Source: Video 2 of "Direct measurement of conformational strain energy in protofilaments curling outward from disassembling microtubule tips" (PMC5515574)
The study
The authors use a feedback-controlled laser trap on purified components, with no cells, to measure forces and movements that single microtubules exert on attached plastic beads. Microtubules are grown from recombinant yeast (S. cerevisiae) tubulin, from seeds or axonemes anchored to the coverslip, so only the minus end is held. A bead is tethered to the microtubule's side through an anti-His antibody bound to a His6 tag on the C-terminal tail of beta-tubulin.

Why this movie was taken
It is a second example of the assay. The bead is first held at low tension (below 1 pN); feedback control is started at -5.6 s to apply 4 pN, by moving the specimen stage; the distal plus end is cut with a second laser at 0 s to induce disassembly. Label-free video-enhanced DIC, one panel. Red dashes: approximate laser trap centre. Scale bar 4 µm. Printed clock, -8.330 to 5.270 s, about 0.03 s per frame. Wild-type or mutant tubulin and bead size are not stated for this movie.

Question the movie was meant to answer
How do the bead and the microtubule behave under load before and after the cut?

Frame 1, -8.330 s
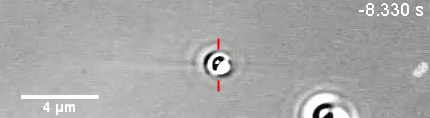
A single microtubule, built from purified yeast tubulin, is holding a bead on its side wall through an antibody bound to the His6 tag on beta-tubulin's C-terminal tail. Its minus end is anchored to the coverslip through a seed or axoneme, while its plus end is free. Tubulin adds at that end with GTP bound and hydrolyses it after incorporation, leaving a GDP lattice whose protofilaments tend to curl but are kept straight by their neighbours and a stabilising end cap. Cutting off the plus end should remove the cap, so protofilaments peel outward and shorten the polymer toward the anchor. The experiment asks whether those curling protofilaments can push the bead against an opposing load before its tether is lost.

For now the polymer should be intact and nearly unloaded: the clock precedes both the 4 pN clamp and the cut, and the bead sits close to the trap centre, as expected below 1 pN. A very faint line running from the bead along the horizontal axis is probably the microtubule, about 25 nm wide and barely above DIC background, so neither its ends nor its polarity can be read here. The larger object nearby is probably another bead; if fixed to the coverslip, it will report stage movement.

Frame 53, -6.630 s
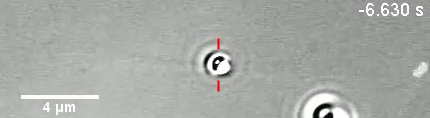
The microtubule and its bead did not visibly change over these 1.7 s, as expected before the clamp starts. The bead holds one position to within a few nanometres and the larger neighbouring bead keeps its place, so the stage is adding no pull beyond the low starting tension. This steadiness alone does not test the antibody tether, because the trap would hold even a detached bead here. The tether will be tested when load is applied.

The faint line on the side of the bead away from the larger bead recurs at about the same place, which supports its being the microtubule. A still fainter line continues from the bead toward the larger bead's side, as expected if the bead is tethered partway along the polymer and not at its end. The contrast comes and goes without any trend, through noise and perhaps slight thermal bending out of focus, so this is not growth or shortening. The plus end may still be adding tubulin, but at growth rates typical for yeast tubulin that would be only tens of nanometres in this time, too little to see.

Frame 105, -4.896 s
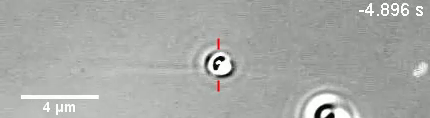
The microtubule now appears to be carrying the clamp load through its antibody-tethered bead. Between -5.78 and -5.47 s, bracketing the stated clamp onset, the bead shifts by only tens of nanometres toward the side facing the larger bead, and its DIC pattern changes and stays changed. The larger bead also shifts slightly that way, so the stage probably pulled the anchored minus end until tension drew the bead off the trap centre. If so, the anchor lies on that side, and the opposite segment leads to the free plus end.

That segment now shows as a straighter, clearer line. Tension should act only between bead and anchor, so it would not stretch this free segment directly; reorientation into focus is a likelier cause. The bead's offset persists without visible slip for about 0.6 s, suggesting that the His6-antibody link, lattice and anchor are holding. Nothing indicates disassembly, as expected before the cut.

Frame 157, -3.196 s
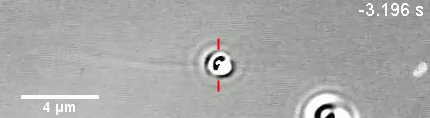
The microtubule is holding the clamp load while its unloaded segment fluctuates. The bead keeps its small offset and the larger bead stays put, so there is no visible slip at the His6-antibody link, no obvious yielding at the anchor and no need for the stage to make up lost tension.

The segment away from the larger bead swings slowly, lying nearly in line with the bead at -4.35 to -3.77 s, then tilting several tenths of a micrometre to one side with a slight bend by -3.20 s. Pivoting about the bead suggests that its far end is free, supporting that as the plus-end side. Such excursions are plausible for thermal motion of a stiff polymer at least 8-10 µm long, although gentle flow could contribute.

The straighter line I noted earlier was therefore a passing orientation, not a lasting effect of load. The segment's fading far end reflects contrast or focus; nothing here shows shortening.

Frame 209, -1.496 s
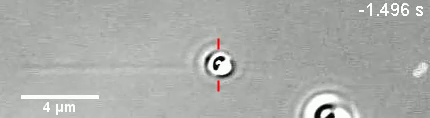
The microtubule is still intact and carrying the clamp load, while its free segment swings back into line with the bead. The segment's far part stands about 0.8 µm to one side at -2.65 to -2.35 s, is about 0.3 µm off by -1.80 s, and lies within about 0.1 µm of the bead axis by -1.50 s. This return fits thermal bending and pivoting better than steady flow: in water, a stiff polymer this long should relax over roughly tenths of a second to seconds.

The segment can now be followed for about 10 µm from the bead, into parts that had faded, so the earlier fading was indeed not shortening. When it is sharply in focus, its contrast ends abruptly at nearly the same distance, about 10.2 µm from the trap centre and just inside the field. That is probably the plus end, and its constancy gives no sign of disassembly, although weak contrast near the field edge could imitate an end.

Neither the bead nor the larger bead moves visibly, so the His6-antibody tether, lattice and anchor have held for about 4 s. Any sustained movement after the cut can be judged against this stable baseline.

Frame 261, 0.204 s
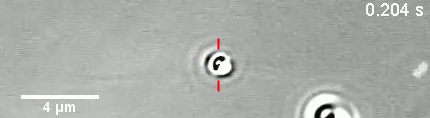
The microtubule has been severed, leaving a short plus-end stub beyond the bead. The cut mark lies about 1.4 µm from the trap centre, on the side away from the larger bead, which confirms that side as the distal, plus-end side. Until -0.07 s the distal segment still pivots about the bead; by 0.00 s its near end has jumped about 0.35 µm sideways off the line to the bead. A segment still joined to the stub could not step sideways there, so the lattice was cut through at about 0 s. The freed piece then shifts and tilts beside its old track and is still faintly present at 0.20 s. Most of its roughly 9 µm should remain, because even fast depolymerisation would remove only a small part in this time.

Cutting should expose GDP-tubulin without its stabilising cap, letting protofilaments curl and peel toward the anchor. The stub itself is not resolved beside the bead's diffraction rings, so shortening cannot be seen directly. The bead and larger bead have not shifted, so the tether and loaded lattice still hold. Cutting outside the loaded segment should leave tension unchanged, and the shortening tip probably has not reached the bead yet.

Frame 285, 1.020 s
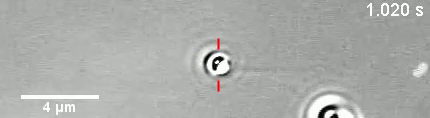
The disassembling tip has probably reached the bead, nudged it against the load and then released it. Bead and larger bead, the latter a marker of the stage, hold still until about 0.68 s. At 0.71-0.75 s the bead moves about 5 nm toward the anchor while the stage moves about 10 nm the opposite way, as a force clamp must to keep tension constant when something pushes the bead anchor-ward. Relative to the anchored polymer the bead gains about 15 nm at 0.75 s, several times the baseline noise, and falls back by 0.82 s. A companion recording at about 1 pN shows the same paired movements, larger and longer. Curling protofilaments pushing sideways would rock the bead back on its tether in this way, and in yeast microtubules such pulses shrink as load rises (PMC9799970).

From 0.85 to 0.95 s the bead shifts about 50 nm away from the anchor, relaxing toward the trap centre. The stage starts anchor-ward at about 0.9 s and has moved about 0.2 µm by 1.02 s, so the clamp is trying to restore lost tension.

Shortening by 1.4 µm in about 0.7 s is roughly 2 µm/s. That is plausible for yeast tubulin, which disassembles about four times faster than bovine tubulin at 0.38 µm/s in the same magnesium (PMC9799970). A push just before release makes tip arrival much likelier than simple failure of the antibody link or anchor. A faint line on the anchor side shows that polymer remains there, and the severed piece drifts near its old track.

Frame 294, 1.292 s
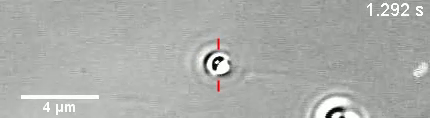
The bead now seems to be free of the microtubule, and the clamp is chasing tension it cannot recover. The larger bead keeps moving anchor-ward, by about 0.36 µm over this interval (roughly 1.3 µm/s), while the trapped bead stays put, so moving the anchored minus end no longer pulls on it.

The anchor-side microtubule appears intermittently as a faint line running from near the bead's rings. By 1.26-1.29 s its near end seems to lie 1-1.5 µm from the bead and a few tenths of a micrometre off the bead axis, as if it had separated and swung aside. This argues against anchor failure, since a polymer released there should have stayed with the bead. It fits release as the disassembling tip passed the tether, in keeping with the brief push seen just before. Stage movement explains part of the gap; disassembly should add to it, though the faint end cannot yet give a shortening rate.

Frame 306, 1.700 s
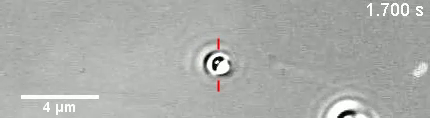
The anchored microtubule is probably still shortening toward its minus end, though the evidence is faint. The clamp keeps pulling without recovering tension: the larger bead moves another 0.55 µm or so anchor-ward, while the trapped bead stays still, consistent with a lost tether.

The polymer's faint near end lies 1-1.5 µm from the trapped bead at 1.29 s, about 2 µm at 1.56 s and about 2.7 µm by 1.70 s. Stage travel explains less than half of this retreat. The excess fits GDP protofilaments peeling from the tip, and so favours release by disassembly over a simple antibody-link failure. It implies roughly 1.5-2 µm/s, matching the time the tip would have needed to reach the bead from the cut and close to what is known for yeast tubulin. Intermittent contrast and tilting make the figure approximate.

On the plus-end side, a faint streak nearly 2 µm off the bead axis is probably the severed piece drifting away.

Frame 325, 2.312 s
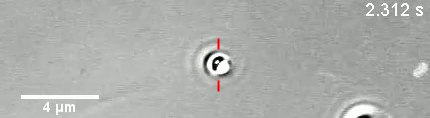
The anchored microtubule is probably still disassembling toward its minus end, with its bead left behind. A faint line whose near end lay about 2.7 µm from the trapped bead is lost at times, then reappears by 2.31 s with its near end about 5 µm away. The larger bead, marking the stage, moves only about 0.8 µm anchor-ward, so the faint end has also gained on that bead by roughly 1.5 µm. Carriage by the stage cannot explain this; peeling GDP protofilaments can. Contrast makes the retreat look uneven, but over the whole time since release the tip has travelled about 3 µm along the polymer in 1.5 s. That is about 2 µm/s, the same pace as from cut to bead, as expected if an uncapped end simply kept peeling.

The clamp still finds no load: the trapped bead stays still while the stage runs at about 1.3 µm/s.

On the plus-end side, the probable severed piece reappears nearly 2 µm off the bead axis and changes its tilt between 1.90 and 2.31 s, as a free polymer drifting and rotating would. Its ends are too faint to tell whether it is shortening.

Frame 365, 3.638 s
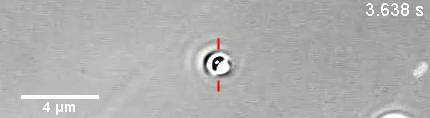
The anchored microtubule has probably shortened to a short remnant, or gone altogether. At about 2.5-2.85 s a last faint trace, about 1 µm long, lies beside the larger bead, 7-8 µm from the trapped bead, and no line can be followed on that side afterwards. While visible the trace travels with the stage and does not clearly retreat, as a surface-held stub near the seed or axoneme would. Its later loss could be continued peeling, but also tilting out of focus, so complete disassembly is not shown.

The clamp still finds no load. The trapped bead stays put, while the larger bead, marking the stage, moves another 1.6 µm or so anchor-ward at about 1.3 µm/s, drifting obliquely, and then halts at about 3.5 s. Tension has not returned at the halt, because the trapped bead shows no new offset; the clamp was probably switched off or reached its travel limit.

The probable severed piece persists on the plus-end side, changing its tilt and standing noticeably steeper by 3.64 s, as a freely rotating polymer would. Its survival is plausible: in other severing experiments, newly cut minus ends often stay stable while uncapped plus ends disassemble. Here its ends are too faint to measure length.

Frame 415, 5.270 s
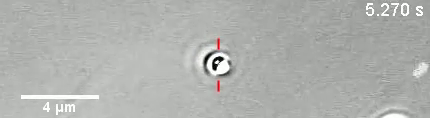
The bead stays in the trap without any sign of a renewed microtubule attachment, and no polymer reappears on the anchor side. The larger bead holds its place throughout, so the stage remains stopped and the clamp is no longer searching for load. The trapped bead keeps the position it has had since release, so no tension has built up on it.

The probable severed piece remains traceable intermittently, still steeply tilted and generally farther from the bead, until only a faint trace is left by 5.27 s. With the stage at rest, its movement fits diffusion or gentle flow of an unanchored polymer. Its fading need not mean depolymerisation.

Overall, the tether held 4 pN before the cut and for roughly 0.7 s after it. The bead was then pushed anchor-ward by about 15 nm for about 0.1 s and released by 0.85 s, probably as curling protofilaments at the disassembling tip passed it. The trap's position record would be needed to measure that push properly.

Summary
A single yeast-tubulin microtubule, anchored at its minus end, held a bead through an antibody on beta-tubulin's His6 tail. Its GDP lattice stores strain that is released as protofilaments curl and peel from an uncapped end. Before -5.8 s the polymer was nearly unloaded. Between -5.78 and -5.47 s the bead shifted about 30 nm anchor-ward and kept that offset, so tether, lattice and anchor were bearing the clamp load. The free plus-end segment, about 10 µm long to its probable end, swung across the bead axis, probably by thermal motion. The cut, about 1.4 µm beyond the bead, freed the distal piece at about 0 s. The bead held still until 0.68 s, was pushed about 15 nm anchor-ward relative to the polymer at 0.75 s, and was released at 0.85-0.95 s, relaxing about 50 nm toward the trap centre. The clamp then drove the stage anchor-ward at about 1.3 µm/s without recovering tension. The anchored polymer's faint near end retreated faster than the stage, leaving only a short trace at 2.5-2.85 s. The severed piece drifted and rotated. The stage stopped at about 3.5 s, and the bead stayed in the trap without reattaching.

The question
The movie answers this largely. Before the cut, bead and microtubule held the load for more than 5 s without visible slip (-4.896 to -1.496 s, including -3.196 s), while the unloaded segment swung freely. After the cut they held for roughly 0.7 s. Then the bead moved briefly toward the anchor while the stage moved the other way to keep tension constant, and the connection was lost (1.020 s), after which stage travel no longer displaced the bead (1.292 and 1.700 s). A push just before release is what curling protofilaments should produce when the tip passes the bead, and a companion recording at about 1 pN shows the same sequence more strongly. Continued retreat of the anchored end from 1.292 to 2.312 s supports tip arrival over failure of the antibody link. The protofilaments themselves are not resolved, and the push lasted only a few frames, so its true size needs the trap's position record.

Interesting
1. The push against 4 pN was small and short, about 15 nm for 0.1 s, against over 30 nm in the companion recording at about 1 pN. Published yeast pulses average 51 nm at 2 pN and shrink with load (PMC9799970), as expected if curls act like springs. Confidence is moderate that the push is real, low for its size, because video frames blur it. Full-speed position records over a range of loads would test it.

2. The severed piece was still traceable seconds after the cut, while the anchored polymer's uncapped plus end retreated at about 2 µm/s. This could mean that the piece's new minus end resists disassembly and its original plus end keeps a cap, as severing studies elsewhere suggest. Confidence is moderate that it persisted, low that its length was stable. Lightly tethered severed pieces, imaged with both ends marked, would show this.

3. The bead did not visibly rebind after release. Tubulin still on the bead might block its antibodies, or the polymer may simply have moved out of reach. Confidence is low. Bringing a released bead to a fresh, stabilised microtubule, with fluorescent tubulin to reveal retained subunits, would separate these.

